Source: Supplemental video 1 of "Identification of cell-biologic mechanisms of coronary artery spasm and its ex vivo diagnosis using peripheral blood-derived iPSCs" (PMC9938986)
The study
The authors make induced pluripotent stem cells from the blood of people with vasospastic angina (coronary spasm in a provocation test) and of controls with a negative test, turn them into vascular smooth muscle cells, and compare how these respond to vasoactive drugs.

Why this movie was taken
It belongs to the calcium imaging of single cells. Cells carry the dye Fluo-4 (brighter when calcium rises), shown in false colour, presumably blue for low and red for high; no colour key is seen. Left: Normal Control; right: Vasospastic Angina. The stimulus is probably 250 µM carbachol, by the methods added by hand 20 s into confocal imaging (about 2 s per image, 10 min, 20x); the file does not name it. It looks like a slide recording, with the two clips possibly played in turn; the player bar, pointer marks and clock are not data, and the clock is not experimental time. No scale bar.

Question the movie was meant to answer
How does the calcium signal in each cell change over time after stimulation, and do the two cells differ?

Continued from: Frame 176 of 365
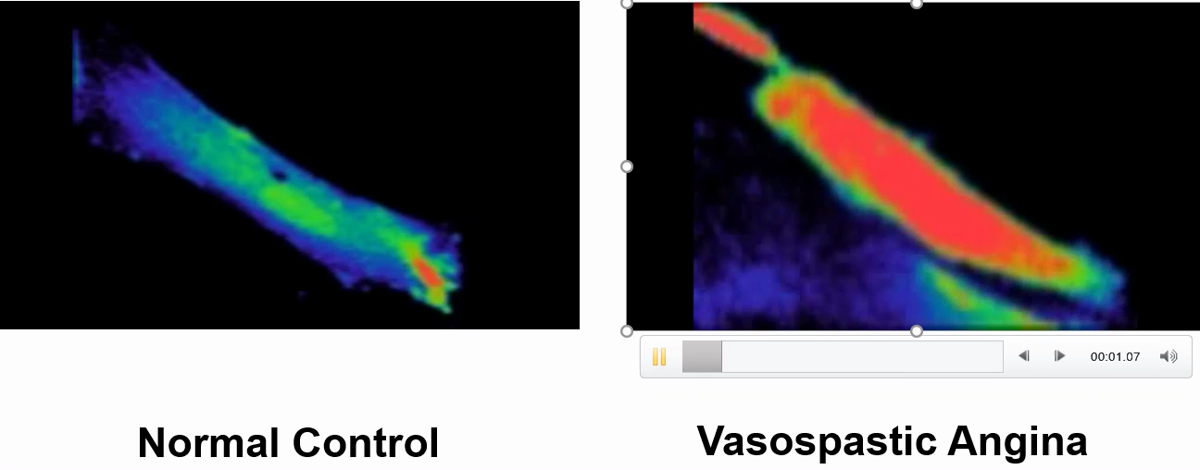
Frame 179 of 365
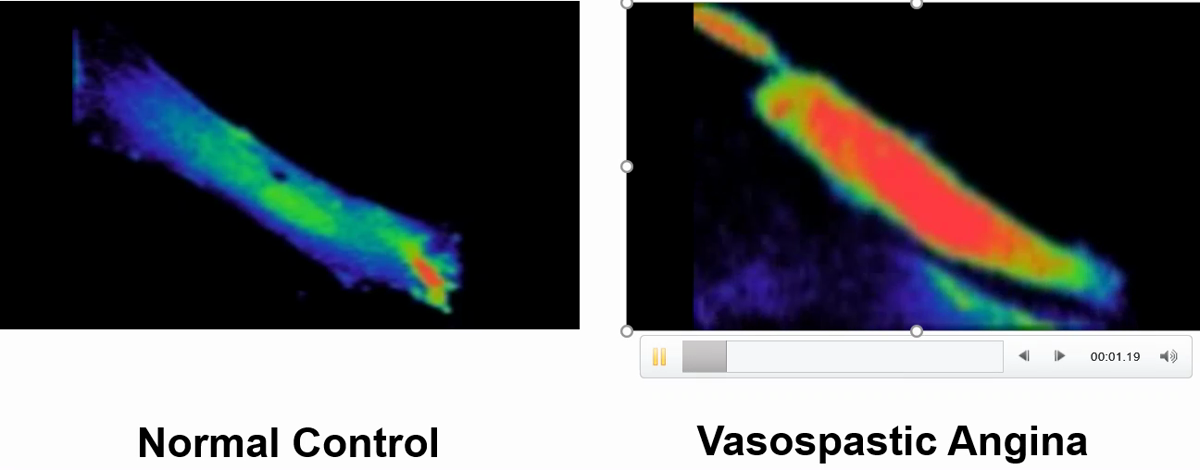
All three cells in the angina dish are now visibly past their peaks, with SERCA and the plasma-membrane exporters probably outpacing store release and calcium entry in each. The new event is in the end neighbour, where Fluo-4 drops out of saturation along most of its visible body. It rose before the spindle and now falls while the spindle's middle is still saturated, though thickness and dye content also affect when each leaves the top of the scale.

The spindle keeps clearing gradually: the saturated island near the shared end shrinks to a small spot, the tapered end falls further, and the saturated core narrows. A less-saturated patch also grows inward from the flank facing the large cell, so the fall is not a perfectly even retreat from the margins; uneven thickness or an organelle there could explain it. The large cell's thin region nears the cutoff. Bleaching may add to this shared decline. No renewed calcium rise or shortening is evident.

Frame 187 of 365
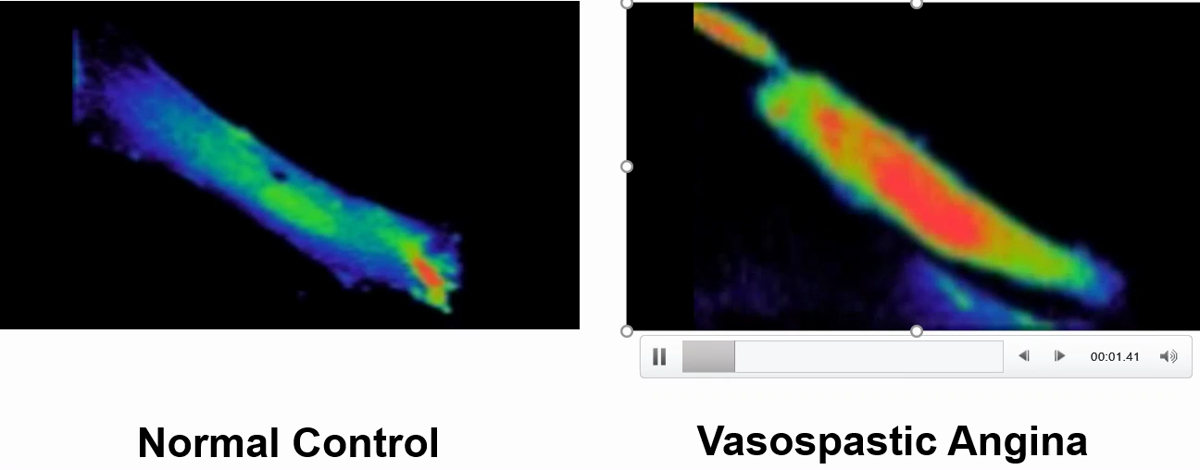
The spindle-shaped angina cell keeps clearing calcium, and the fall now reaches its middle. The less-saturated patch on the flank facing the large cell extends across the body, splitting the saturated core into a small remnant toward the shared end and a larger oval at mid-body. SERCA and the plasma-membrane exporters are probably still outpacing release and entry, so the earlier saturation was not an indefinite plateau, although its true peak remains hidden.

The surviving oval may be the nucleus. Nuclear calcium largely has to leave through the pores before it can be pumped away, and Fluo-4 often reads brighter there, as it probably did in the control cell. Thick cytoplasm around the nucleus would look much the same.

The large cell's thin region sinks almost to the cutoff and its edge dims further, while the end neighbour declines only slightly. Cells in this dish therefore still differ in timing. Bleaching may contribute, but no second transient or shortening appears.

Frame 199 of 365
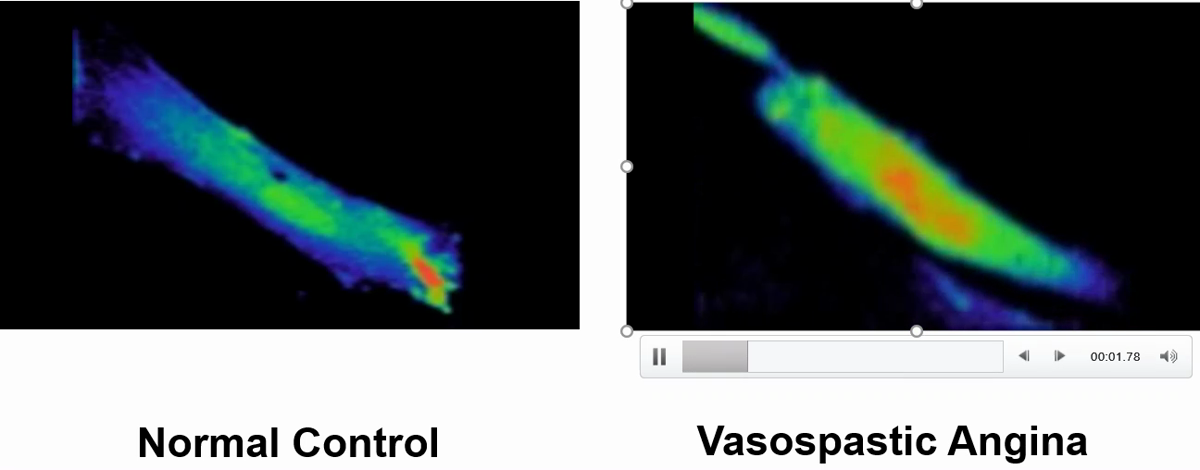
The spindle-shaped angina cell has now left saturation everywhere, so its calcium is visibly falling even at mid-body. SERCA and the plasma-membrane exporters are probably still outpacing release and entry, but most of the body remains well above its dim, even resting level, so recovery is incomplete. How fast it falls is uncertain, partly because the clip plays unevenly.

The mid-body oval shrinks and fades into two brighter spots joined by a narrow waist. It remains the strongest region, which still fits a nucleus losing calcium through its pores, but its uneven breakup fits locally thick cytoplasm just as well. Small dim spots emerge toward the tapered end, perhaps vesicles or other dye-poor organelles that strong Fluo-4 had masked.

The end neighbour, which had barely declined before, now falls clearly too, while the large cell's thin region drops almost entirely below the cutoff. This shared dimming fits clearance in all three cells, with bleaching possibly adding to it. No second transient or shortening appears.

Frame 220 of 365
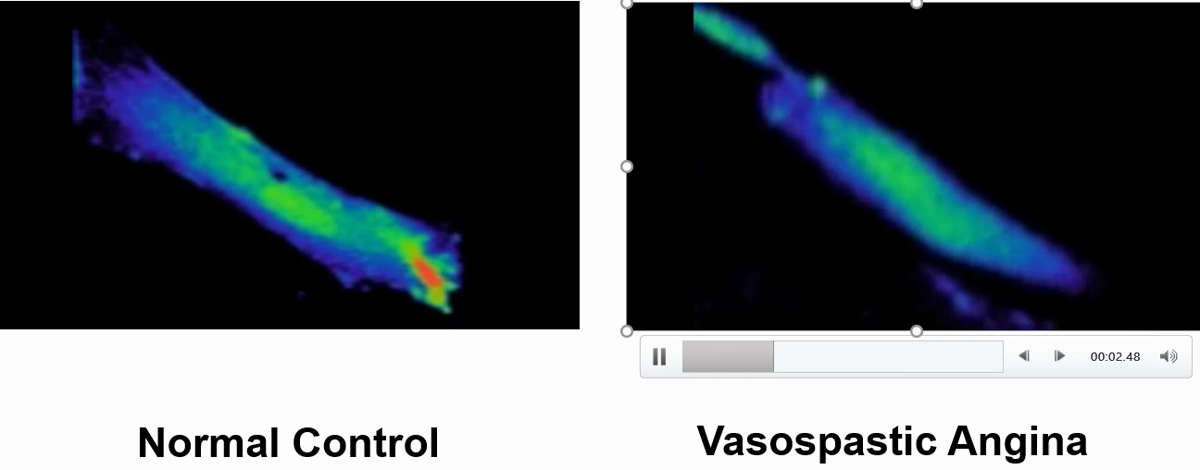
The spindle-shaped angina cell keeps clearing calcium along its whole length, with no plateau and no second transient. Fluo-4 at mid-body falls steadily from near the top of the scale to a middle level, so SERCA and the plasma-membrane exporters are probably still outpacing release and entry, with bleaching possibly adding to the fall. The two brighter mid-body spots blend into one smooth gradient, highest along the cell's axis. With no oval boundary emerging, this favours thick cytoplasm over the nucleus, though a blurred nucleus remains possible.

One small spot at the shared end fades less than its surroundings and now stands out. It could be a dye-trapping organelle or a thick fold; a lasting local calcium source is less likely without any flare.

The end neighbour dims more gently than the spindle, and only faint remnants of the large cell stay above the cutoff. The spindle's tapered end appears to draw back, but it fades first, so this is not evidence of contraction.

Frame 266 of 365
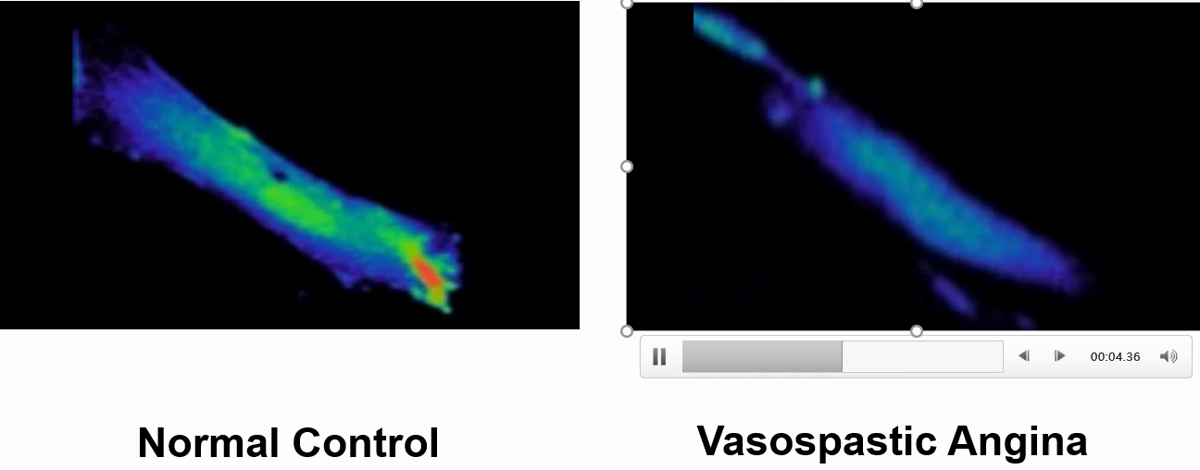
The spindle-shaped angina cell is still clearing calcium, but the decline is slowing toward a near-steady level. Fluo-4 at mid-body drops most early in this interval, then changes little more than the flicker between images and ends close to its level before the first transient. Falling calcium gives SERCA and the plasma-membrane exporters less to bind, so removal probably comes close to balancing store leak and calcium entry. This looks like a return to rest, but if dye has been lost, the same brightness could hide calcium held slightly high by continued entry while carbachol is present.

Some loss is likely, because the end neighbour sinks clearly below its own starting level and the large cell's edge patch shrinks to less than it showed before the response. The spindle does not fade almost to black as the control did, so any loss here is probably milder, though the clips may not be matched.

The spot at the shared end hardly dims, which favours trapped dye over a calcium source. The tapered end shows no clear shortening, and no second transient appears.

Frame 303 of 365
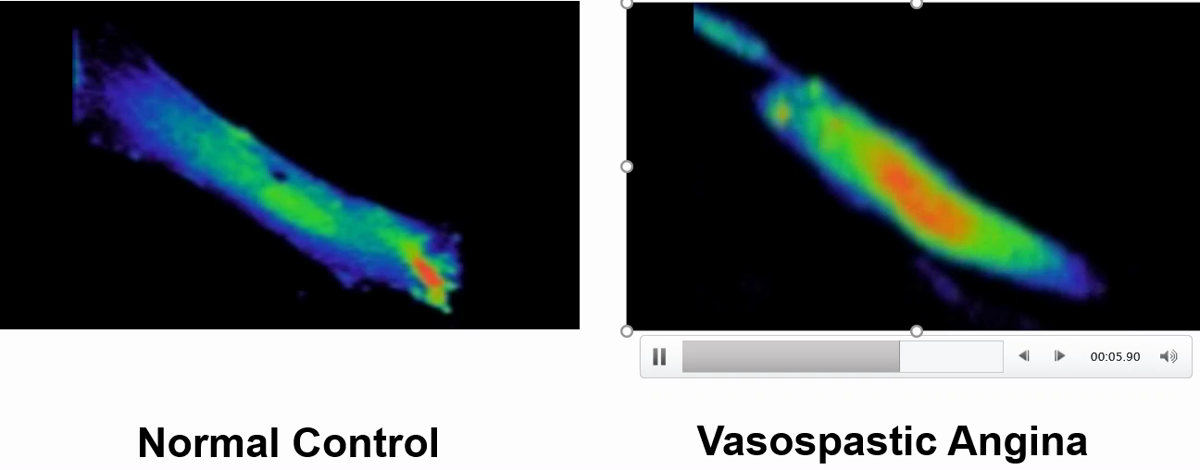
The spindle-shaped angina cell starts a second calcium rise, so the near-steady level in the last note was a pause rather than the end of its response. Fluo-4 at mid-body first creeps up, then climbs faster until the axis nears the top of the scale and both ends follow, the tapered one last. This fits a store partly refilled by SERCA, with IP3 receptors reopening and released calcium recruiting more release. The climb is more gradual than the first, which took one or two images, so calcium entry through store-operated or voltage-gated channels could contribute.

The end neighbour barely changes and the large cell's remnant stays faint, which argues against a shared focus or brightness shift and suggests that the trigger lies within this cell. The strong return also confirms that plenty of working dye remains.

The small rounded lobe at the shared end rises strongly with the body, while the adjacent spot brightens far less, which still fits trapped dye there. The control showed no second rise, but its whole clip is shorter on the player than the spindle's record up to this rise, so it may not have been followed long enough to show one. No shortening is evident.

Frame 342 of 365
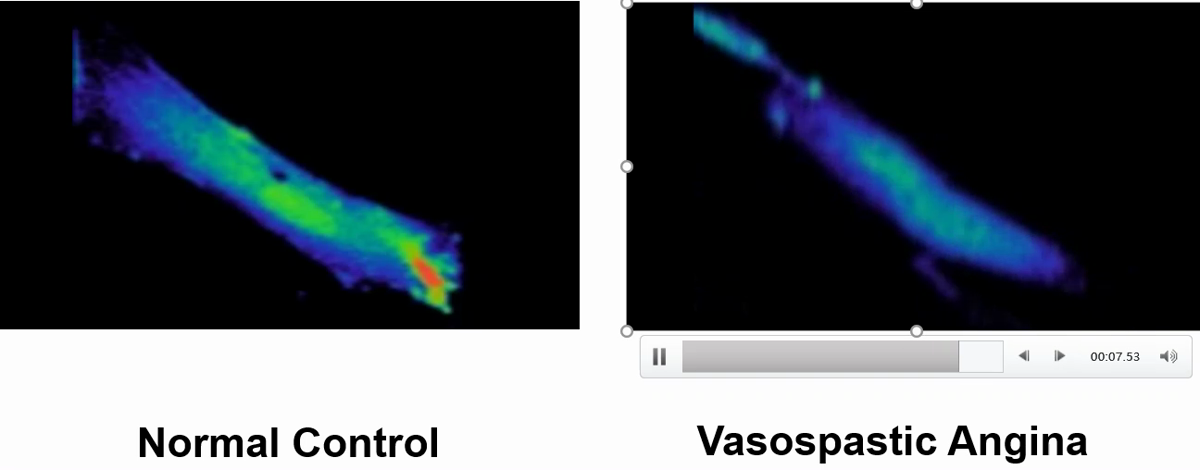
The spindle-shaped angina cell has finished its second calcium rise and is clearing it, so the rise was a discrete transient rather than the start of a sustained elevation. Fluo-4 at mid-body turns down almost at once from near the top of the scale and falls steadily to a low level, with both ends dimming too. SERCA and the plasma-membrane exporters are probably outpacing release again. The lack of a plateau argues against strong, lasting calcium entry, though entry could still have helped build the rise.

Near-maximal signal was confined to the axis this time, whereas the first transient saturated most of the body. A partly refilled store or desensitised receptors could explain the smaller peak.

The end neighbour and the large cell's remnant barely change, so bleaching or a shared focus shift cannot explain most of the fall. The rounded lobe dims with the body while the adjacent spot persists, which still fits trapped dye. The tapered tip fades without clear shortening, and no third rise appears.

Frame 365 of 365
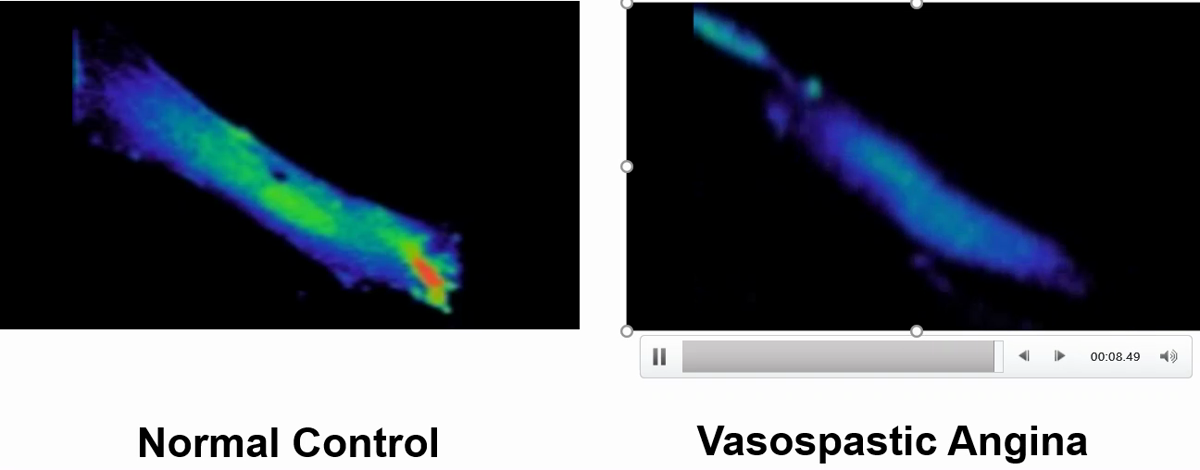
The spindle-shaped angina cell is in the slow tail of clearing its second calcium transient, with no third rise before the recording stops. Fluo-4 along the axis dims only slightly, by little more than the flicker between images, and evens out toward the flanks. SERCA and the plasma-membrane exporters are probably close to balancing store leak and calcium entry again. The similar pause after the first transient was followed by another rise, so this quiet stretch does not prove the response is over.

The end neighbour and the spot at the shared end hold nearly steady, while the large cell's remnant stays barely detectable. The tapered end shows no clear withdrawal, so contraction remains unshown.

Overall, the angina spindle shows two discrete transients, the control one. The control clip is only about half as long on the player, and at the matching position the spindle too had fired just once, so the count alone does not separate them. Repeated release could prolong myosin light-chain kinase activity and favour spasm, but the spindle's neighbours showed only one visible rise each. Cell-to-cell variation, saturation and possibly unmatched clips mean that disease cannot be named as the cause from this pair.

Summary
In vascular smooth muscle cells, carbachol (the probable stimulus) normally acts through muscarinic receptors, Gq and IP3 to release calcium from the sarcoplasmic reticulum. Calcium-calmodulin then activates myosin light-chain kinase, while SERCA and plasma-membrane exporters restore rest. The movie shows only the Fluo-4 signal, not these steps. Times are movie frames; the player clock gives position in each clip, not experimental time.

The control cell dims over frames 25–30, then fires one whole-cell transient (frames 31–32), its nucleus peaking one image after the body. A sliver of a neighbour peaks later (frames 37–40). The control cell is well below its starting level by frame 47 and almost black by frame 140, probably partly through dye loss, bleaching or a focus shift. Its clip then resets.

The angina dish is steady at frame 162. A large neighbour fires at frame 163; by frame 166 the end neighbour and then the spindle-shaped cell have followed. The spindle is almost wholly saturated at frame 170, out of saturation by frame 199 and back near its starting brightness by frame 266. It rises again by frame 303, falls by frame 342, and ends near its starting brightness at frame 365. No cell visibly contracts.

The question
The movie answers this partly. The control cell shows one rise and fall (frames 31–47, then decline to 140), whereas the angina spindle shows a large, slowly clearing transient (163–266) and a smaller second one (by 303, falling by 342). From its own baseline, the spindle rises from low signal to saturation over most of its body; the control, starting brighter, saturates mainly at its nucleus and tip. Both clips reach their first rise after about half a second on the player, which suggests a similar schedule. If playback rates match, the spindle takes several times longer to return to its starting brightness, though the control's falling baseline exaggerates this. The second rise is weaker evidence: the control clip ends at 4.36 s on the player, a position at which the spindle had also fired only once. Saturation hides the true peaks, so amplitudes cannot be compared exactly. Unconfirmed timing and settings and one followed cell per group prevent attributing any difference to disease.

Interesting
1. The spindle fires a second transient while its neighbours barely change (frames 266–342). This could mean its store refills and releases again, perhaps helped by calcium entry, which might prolong contraction; in a model of airway smooth muscle, store-operated entry can sustain agonist-driven oscillations [PMC3723852]. I am fairly sure of the event, unsure of the mechanism. Test: count repeat transients in many cells from several donors over equal recording times, with calcium-free medium, store-operated or L-type channel blockers, or SERCA inhibition.

2. Cells in the same dish respond at different times, in the control clip (frames 31–40) as well as the angina clip (163–167). This suggests differing IP3 thresholds or drug arrival; gap-junction spread is possible. Carbachol responsiveness also varies widely between cultured human coronary smooth muscle cells [PMC8446542]. The order is clear, the cause uncertain. Test: fast imaging with uniform perfusion, caged IP3 and gap-junction blockers.

3. The control loses signal even before its transient and ends far below its start. The spindle ends near its own start, but its end neighbour and the large cell's edge finish below theirs, so some loss probably affects both recordings. Dye loss, bleaching or a focus shift seems likelier than stronger extrusion in the control, with fairly good confidence. Test: ratiometric dye, unstimulated controls and end-point ionophore calibration.

